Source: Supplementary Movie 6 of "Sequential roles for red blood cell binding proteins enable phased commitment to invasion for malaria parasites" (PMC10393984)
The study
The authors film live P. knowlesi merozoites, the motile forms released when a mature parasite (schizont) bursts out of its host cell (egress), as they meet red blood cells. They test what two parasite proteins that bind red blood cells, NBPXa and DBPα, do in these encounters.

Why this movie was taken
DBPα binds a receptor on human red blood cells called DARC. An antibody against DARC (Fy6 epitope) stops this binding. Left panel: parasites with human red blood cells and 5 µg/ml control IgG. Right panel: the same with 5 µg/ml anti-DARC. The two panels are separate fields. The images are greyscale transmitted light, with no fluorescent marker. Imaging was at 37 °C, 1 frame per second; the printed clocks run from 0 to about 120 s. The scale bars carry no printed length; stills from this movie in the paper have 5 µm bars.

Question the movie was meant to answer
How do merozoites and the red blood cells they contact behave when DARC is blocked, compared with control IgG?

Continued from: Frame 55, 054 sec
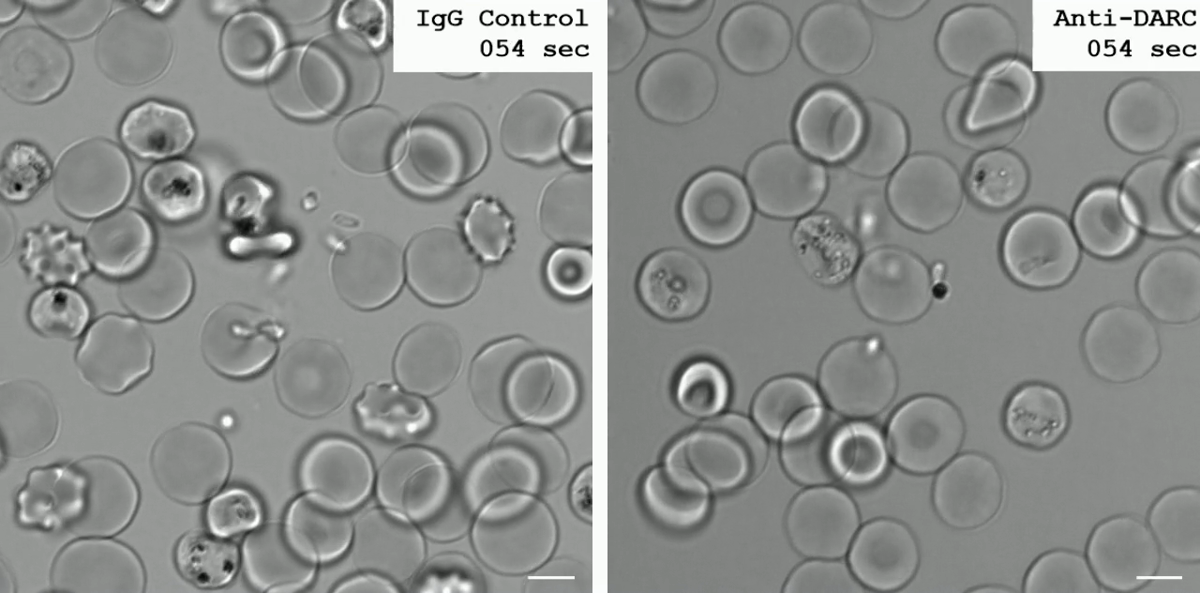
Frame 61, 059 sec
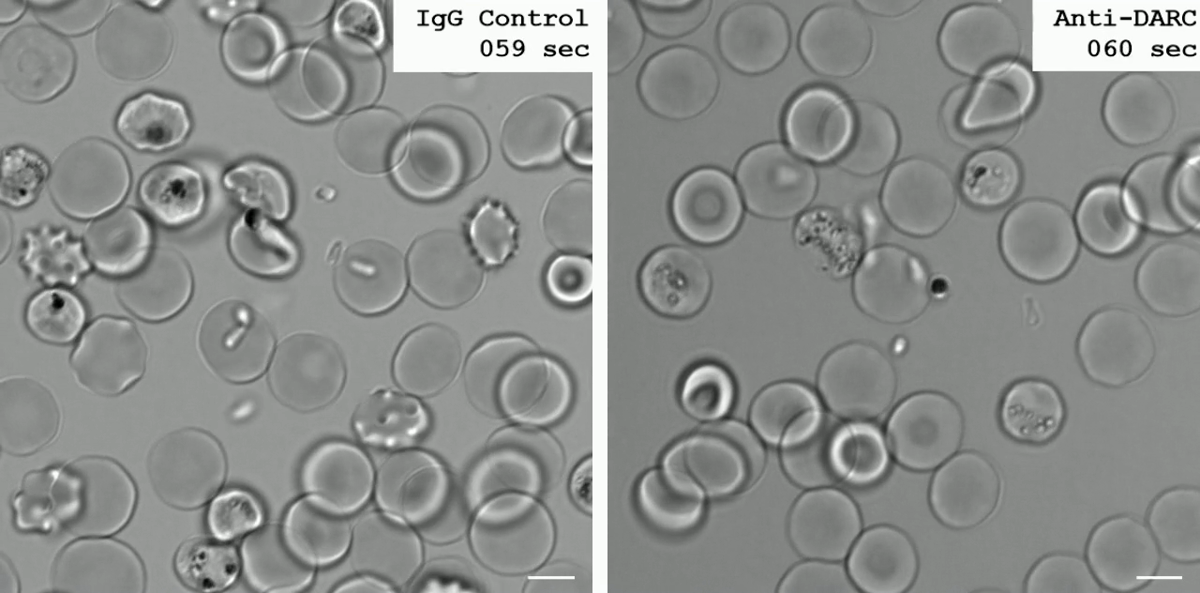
Both treatments now show release from distortion, but with DARC blocked it ends in detachment. The second host is smooth and round, and the faint body on it slips to its lower rim at 56-57 s and lies free below by 60 s. That body was therefore on the surface: a second episode of strong deformation has ended without entry. The end-on merozoite on the lower cell also lets go by 59 s. Others still move across host faces, including one from the rim of the upper-left cell inward.

In the control, the creased lower-left cell rounds up while its paired bodies, joined end to end and spanning about 5 µm, pivot about their inner end until both lie within its outline by 59 s. The outer body swings across the rim sideways instead of being drawn in through it, and together they are about twice as long as a free merozoite. Both facts favour two merozoites on the surface over one constricted parasite entering. On the fresh cell, a rod moves inward from the rim without deforming it. The cells bridged at the pigment unfold partly but stay attached and creased there, so that hold persists. No new spiking is visible.

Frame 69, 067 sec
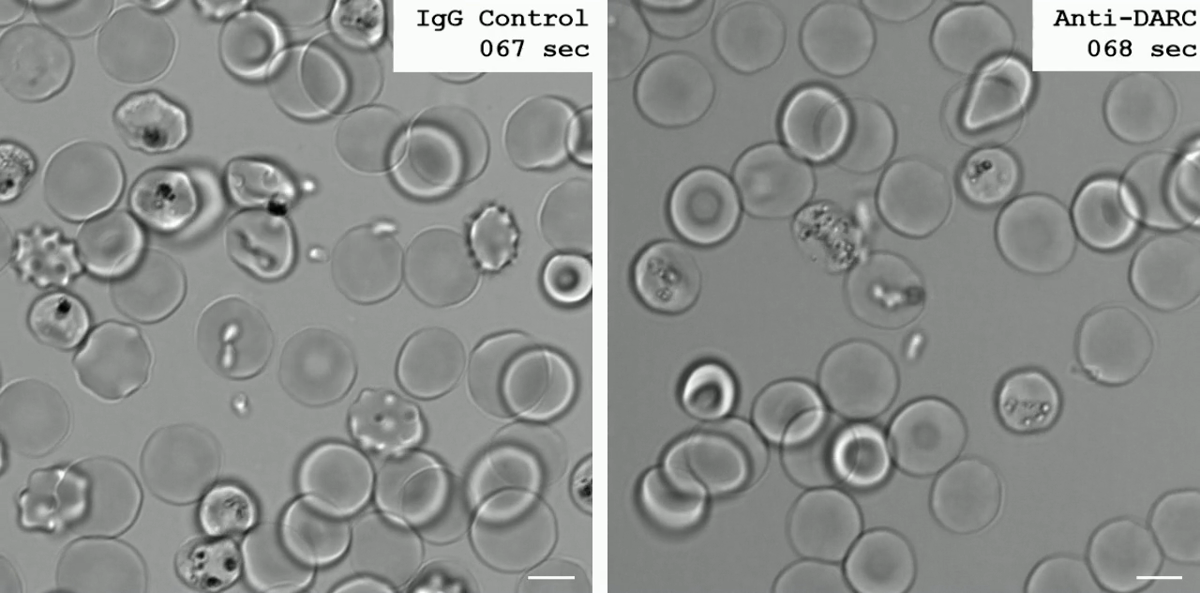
The two control merozoites on the lower-left red cell stay joined and turn together without entering. For 8 s they remain within the smooth, round outline of the host, with centres about 3 µm apart. Each measures about 2-2.7 µm, as long as a free merozoite beside that cell, so neither is shrinking as a parasite passing through a tight junction should. Their tapered ends meet at the waist; they may be siblings that did not separate at egress, though that is a guess.

At the pigment, the lower bridged cell refolds at 62–65 s, then opens by 67 s with irregular internal creases. The upper cell also broadens around one or two rounded outlines about 2 µm across, which could be merozoites pressed against the membrane or membrane pockets, and a free merozoite reaches its outer rim by 65–66 s. The rod on the fresh cell swings out over the upper rim at 65-66 s but lies along that rim again by 67 s, without deforming the cell.

With DARC blocked, merozoites meet the pigment granule at about 61–64 s, and by 67–68 s both lie over the neighbouring host. They probably tow it, showing traction without DARC binding, though drift could contribute. That cell stays round, and no new spiking is visible.

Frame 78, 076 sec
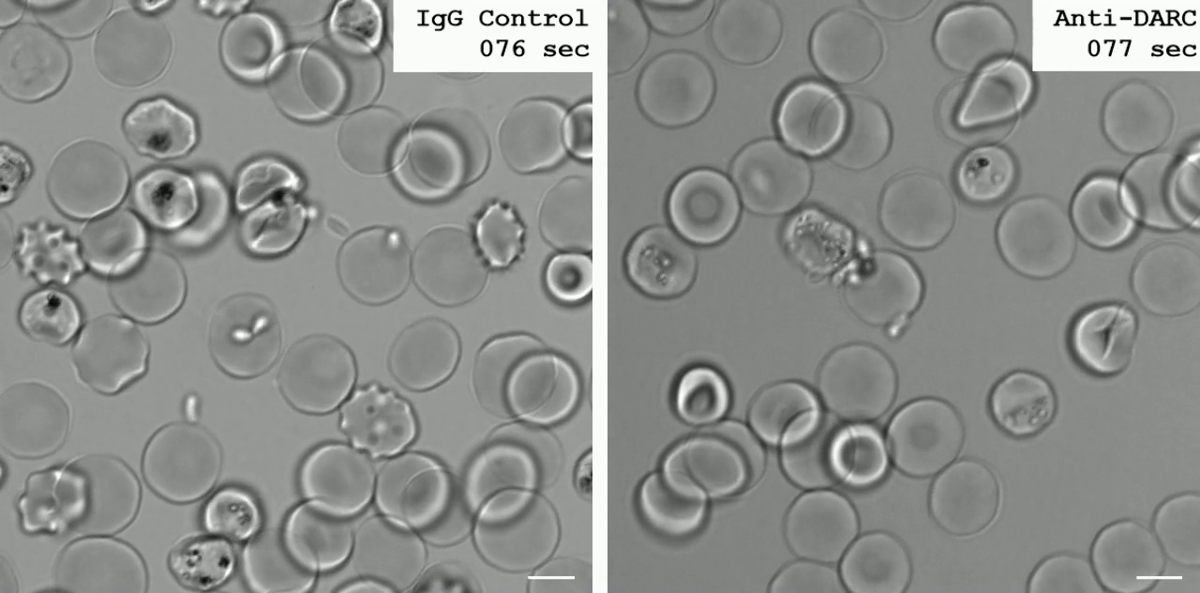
Blocking DARC again fails to prevent a strong grip on a host. A third red cell, round at 68 s with a small body at its lower rim, folds inward by 70 s, becomes narrow and twisted by 74 s and is still deeply creased at 77 s. Pulling by a merozoite, using NBPXa or other adhesins, is the likely cause, since its neighbours stay round. The pigment granule slides back across its host to the granular cell, so any towing reverses, and the free merozoite reaches that host's lower rim by 76 s without folding it.

In the control, the joined pair turns by about 100° between 67 and 73 s and bends sharply at its waist at 69 s, when the host membrane creases faintly beneath it. The host otherwise stays round and both bodies keep the length of a whole merozoite, so this is two parasites twisting and tugging on the surface rather than one squeezing in. The bridged cells twist and crumple at 69–73 s, then broaden, still creased around the pigment. Neither field shows clear entry or new spiking.

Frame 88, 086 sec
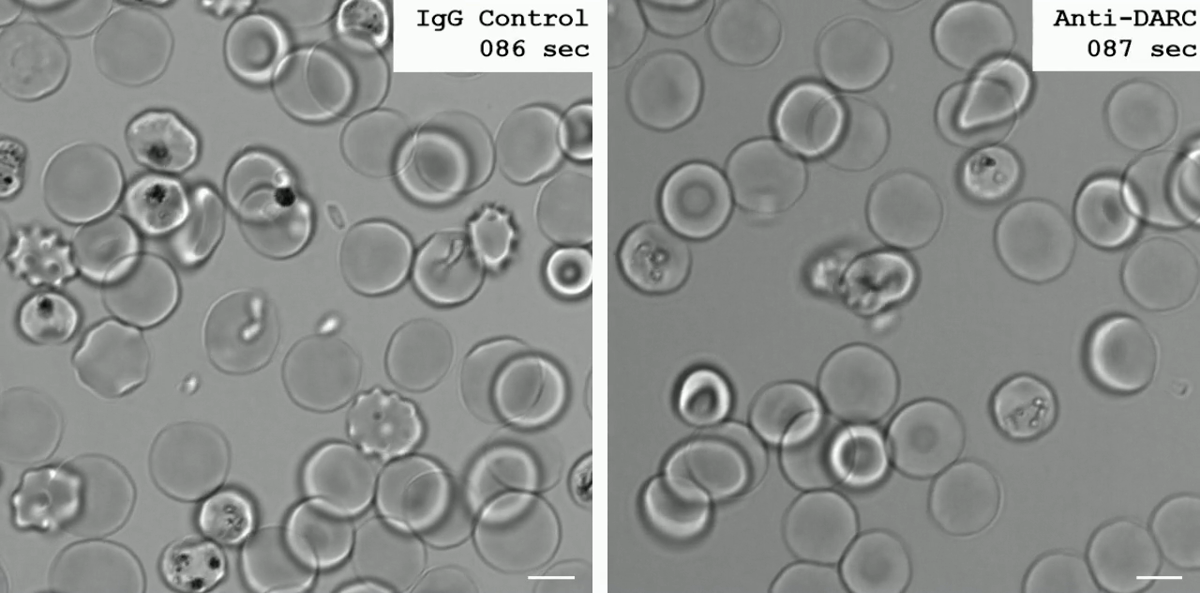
Merozoites in both fields drop one host and fold another within seconds. With DARC blocked, the deeply creased third cell springs open between 77 and 79 s. The merozoite slips round its right rim, projects outward at 82–84 s, then separates and is well clear by 87 s, so a third strong deformation ends in detachment without entry. The host beside the pigment, round until now, creases around bodies from the cluster at 82–84 s and is crumpled by 87 s. This supports traction without DARC binding, although sticky pigment may contribute.

In the control, a rod crosses from the rim of the fresh cell to its right neighbour by 78–79 s. That cell is sharply folded at 81 s, then rounds up with a branched crease or body persisting inside its outline, which may mark a hold or early entry. The cells bridged at the pigment relax into smooth, overlapping discs by 84–86 s, but a compact rounded body stays at the rim of the upper one beside the pigment. The grip may simply have slackened, or a merozoite may be held end-on there: in another recording from this study a host rounds up in the same way while a merozoite enters. The joined pair turns toward its host's rim, both bodies unchanged. No new spiking is visible.

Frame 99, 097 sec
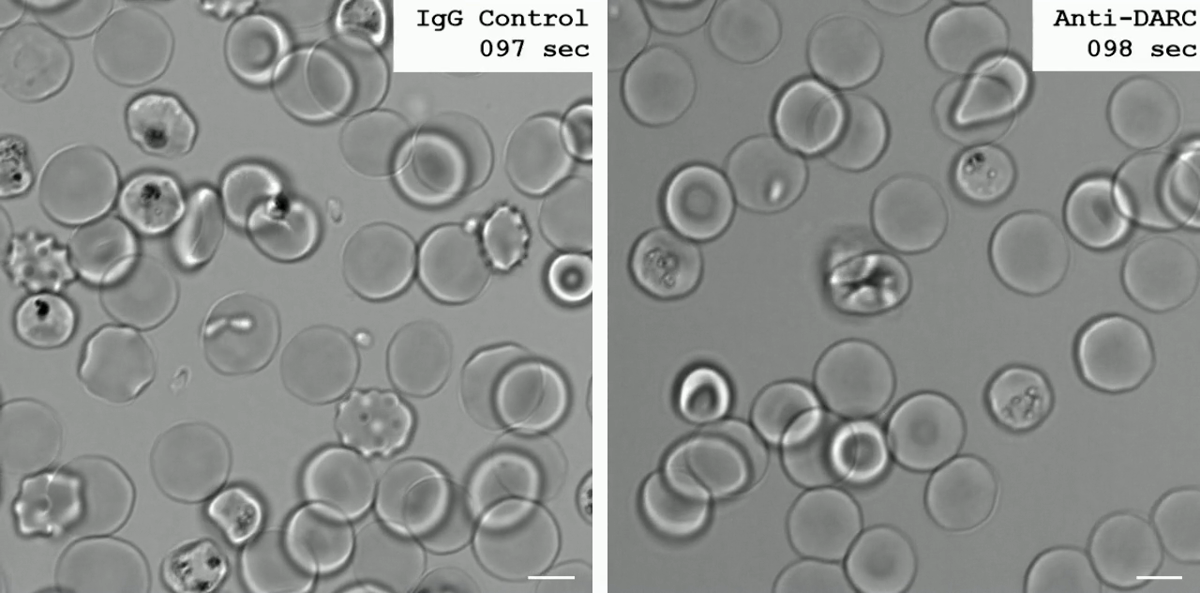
Folding without commitment continues in both fields. In the control, the branched crease on the fresh cell's right neighbour was a surface hold, not early entry: that cell folds again at 88–91 s against the crenated cell, then becomes smooth and round by 95–97 s, with a small bright body left at its rim. The joined pair swings round its host and bends sharply at the waist, creasing the membrane beneath for about a second at 93 s, yet both bodies stay merozoite-length after almost 40 s. That is longer than the roughly 30 s other Plasmodium merozoites take to enter (PMC3515438), so surface attachment remains the best reading. At the pigment, creases re-form in the lower cell from about 93 s while rounded bodies stay beside the granule, so that hold had not ended.

With DARC blocked, the host beside the pigment stays crumpled while its creases shift into a star pattern, probably under repeated pulling by several parasites. A rod settles on the upper-left cell from 91 s without deforming it. No new spiking is visible.

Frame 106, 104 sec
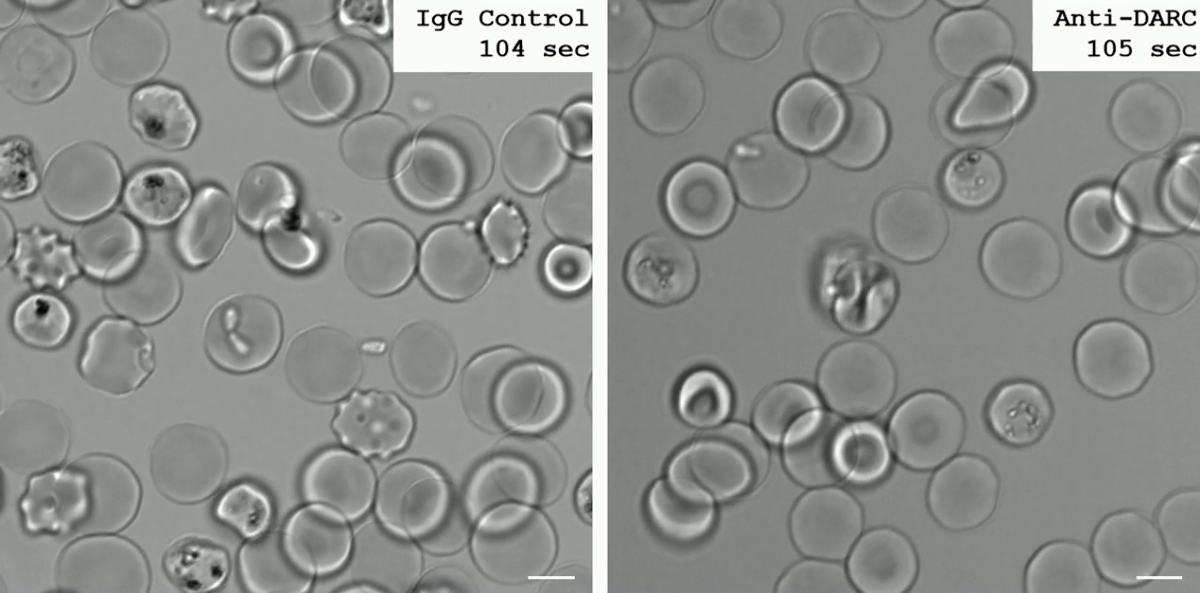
A control merozoite now engages another host quickly and end-on. Free at 97 s, it swings round, touches the rim of the already scalloped red cell beside the two-lobed body's host with one tip by 101-102 s, and by 104 s a compact body lies within that outline beside a pinched rim. Motor-driven pulling after apical contact would look like this, but so would membrane wrapping; entry is unproven, and polarity cannot be seen. The two-lobed body rotates and bends, with both lobes still similar in size, further favouring linked merozoites over entry. At the pigment, the lower bridged cell folds into a narrow profile by 101 s, so that hold has tightened again.

With DARC blocked, the rod on the upper-left cell glides about 4-5 µm to its far rim, turning as it goes, without deforming it. The host beside the granular cell stays crumpled, its star of creases becoming an upright fold, so strong grip persists for some 20 s. No new spiking is visible.

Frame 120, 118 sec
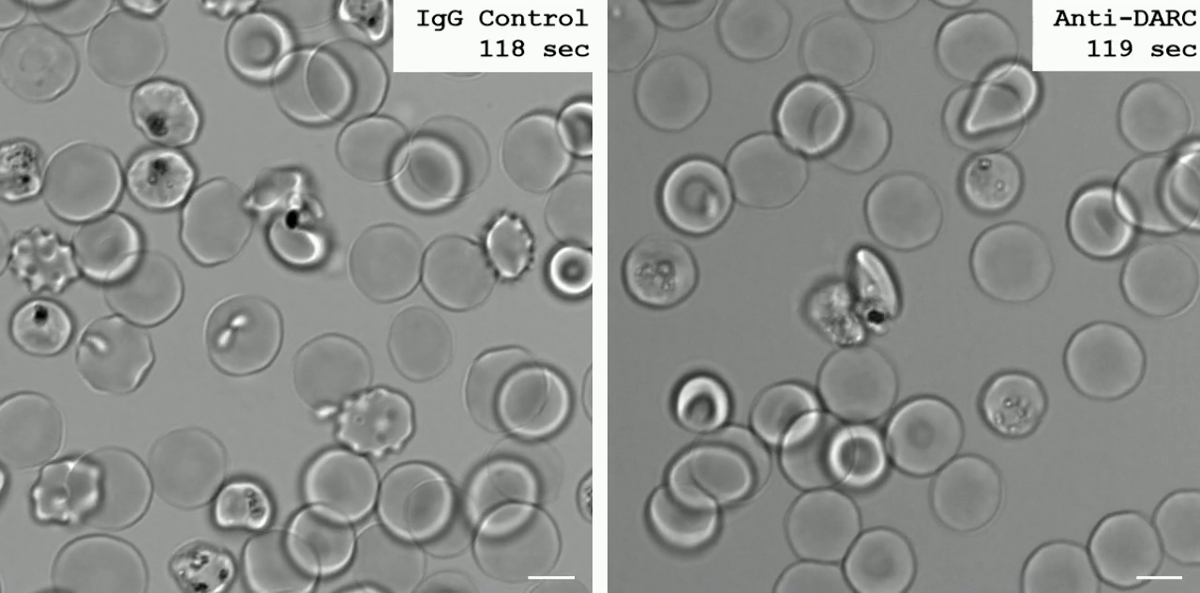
A control merozoite glides round the scalloped lower-left host without entering. Its pale outline passes from the right rim over the top by 111 s, the upper rim buckles at 111–113 s, and by 114-115 s the parasite stands outside the outline on the left before lying across the face at 118 s. A body that leaves the outline and returns is on the surface, probably having crawled from the underside to the upper side. The joined pair keeps turning, creasing its host for about a second at 105 and 108 s with both bodies unchanged, so it too pulls without entering. At the pigment, a rounded body about 1.7 µm across stays beside the granule, and a free rod reaches the bridged cells by about 111 s. The upper cell crumples at 116-118 s, from a fresh grip or possibly as a late response if that rounded body is entering. Another merozoite dents the spiky cell's upper left rim at 110-112 s and slides off by 116 s.

With DARC blocked, the long-crumpled host narrows to a bright blade against the granular cell by 119 s, either folded or edge-on, pigment at its base. The upper-left rod crosses toward its left neighbour at 107 s, whose central dimple becomes lopsided from about 114 s.

By the end, gliding and strong deformation have persisted without DARC binding, with repeated detachment. Neither field shows unequivocal entry or new spiking, so this clip alone cannot place the DARC-dependent step.

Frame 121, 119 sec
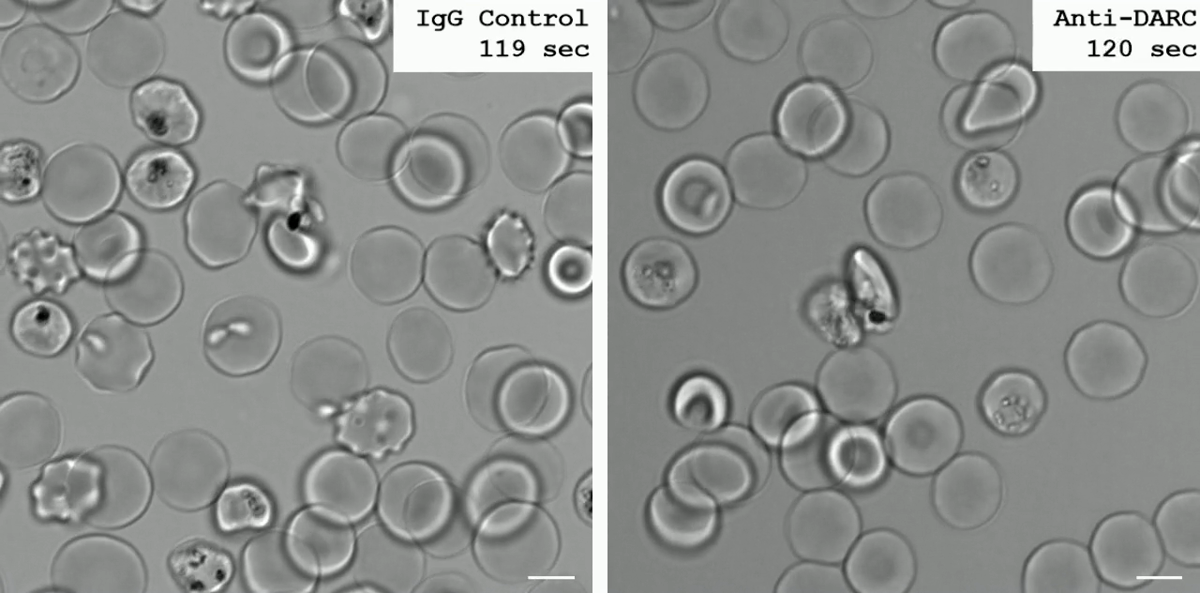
The clearest response in this last second is in the control, where the upper red cell at the pigment crumples further. Its outline draws into sharper corners, one touching the neighbouring red cell, while a rod-shaped merozoite and a rounded body stay beside the pigment and the lower partner remains bent around it. The membrane is probably still under active pull from a fresh grip, though sticky pigment may share the load. These corners look like tension folds on a held cell rather than the even spiking of echinocytosis, but the clip stops too soon to exclude the start of a response to entry.

The joined pair turns slightly further with both bodies unchanged, and the merozoite on the scalloped host stays across its face, so neither shows progress toward entry. With DARC blocked, the narrowed host stays pressed against the granular cell with pigment at its base, showing no recovery or release.

The clip therefore ends with hosts still distorted in both fields and no unequivocal invasion in either. It supports deformation without DARC binding, but whether blocking DARC stops later commitment needs counts across many such encounters.

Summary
*P. knowlesi* merozoites search by gliding, gripping and pulling on red cell membranes, and often let go to try another host. Both fields start with newly freed merozoites (000 s).

With DARC blocked, one host folds by about 7 s and recovers by 33 s, a second is deformed at about 41-54 s, and a third at about 70-79 s. Each of these episodes ends with an apparent merozoite free of the host. A fourth host crumples from 82-87 s and is still distorted at 120 s.

Control merozoites fold the lower host at 15-19 s, the host at the pigment repeatedly from 20 s, and a further cell at 81-97 s. A joined pair works on the lower-left host from about 49 s to the end without shrinking; each body is as long as a free merozoite (about 2-2.5 µm). A merozoite on the scalloped host from 104 s moves round it, stands outside its outline at 114-115 s and ends across its face, so it is on the surface.

NBPXa or other adhesins, coupled to actomyosin, probably supply the traction. Neither field shows unequivocal entry or new spiking.

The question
The movie answers this partly. Merozoites facing blocked DARC still glide, cross between hosts and deform them strongly (7, 49, 74 and 87 s), so these steps do not appear to need the DARC bond, assuming the antibody blocked it fully. Three strong deformations end in release (33, 60 and 87 s), with no convincing entry; the fourth is unresolved at 120 s.

The control behaves similarly. Its only remaining candidate for entry is a compact rounded body fixed beside the pigment from about 83 s, on a cell that crumples at 116-119 s; a stuck merozoite fits equally well. So this clip shows that deformation survives DARC blockade but does not itself show where the treatments part. In *P. vivax*, Duffy binding protein is tied to junction formation (PMC4179233), and antibody to DBPα reduces *P. knowlesi* invasion (PMC6062950), which fits a role after deformation. Testing that here needs invasion counts from many encounters.

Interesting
1. The joined control pair stays together for about a minute, turning, bending at the waist and briefly creasing its host (69, 93, 105 and 108 s). I read it as two merozoites on the surface (moderate to high confidence). Their tapered ends meet, and the broad end is reported to be apical (PMC13212327), so they may be siblings joined at the rear that pull against each other (low confidence). Labelling membranes, DNA and apical organelles would test this.

2. Pigment remnants stay with distorted hosts, and in the control two red cells fold around one from about 47 s. Sticky remnants may bridge cells or keep merozoites beside hosts (moderate confidence in the association, low in the cause). Purified remnants without merozoites, or merozoites with actin blocked by cytochalasin D, would test whether pigment alone deforms cells.

3. Hosts regain a round outline within 1-2 s of strong folding (anti-DARC 26-27 and 77-79 s) without spiking. Deformation alone may therefore not trigger echinocytosis, which could need later secretion or junction formation (moderate confidence). Recoil does not by itself mean failure, since a host in another recording from this study rounds up just before entry. In *P. yoelii* and *P. falciparum* spiking starts 30-70 s after internalization (PMC3515438), so a two-minute clip could miss it after a late entry. Calcium-dye imaging of aborted and completed invasions, followed for longer, would test this.

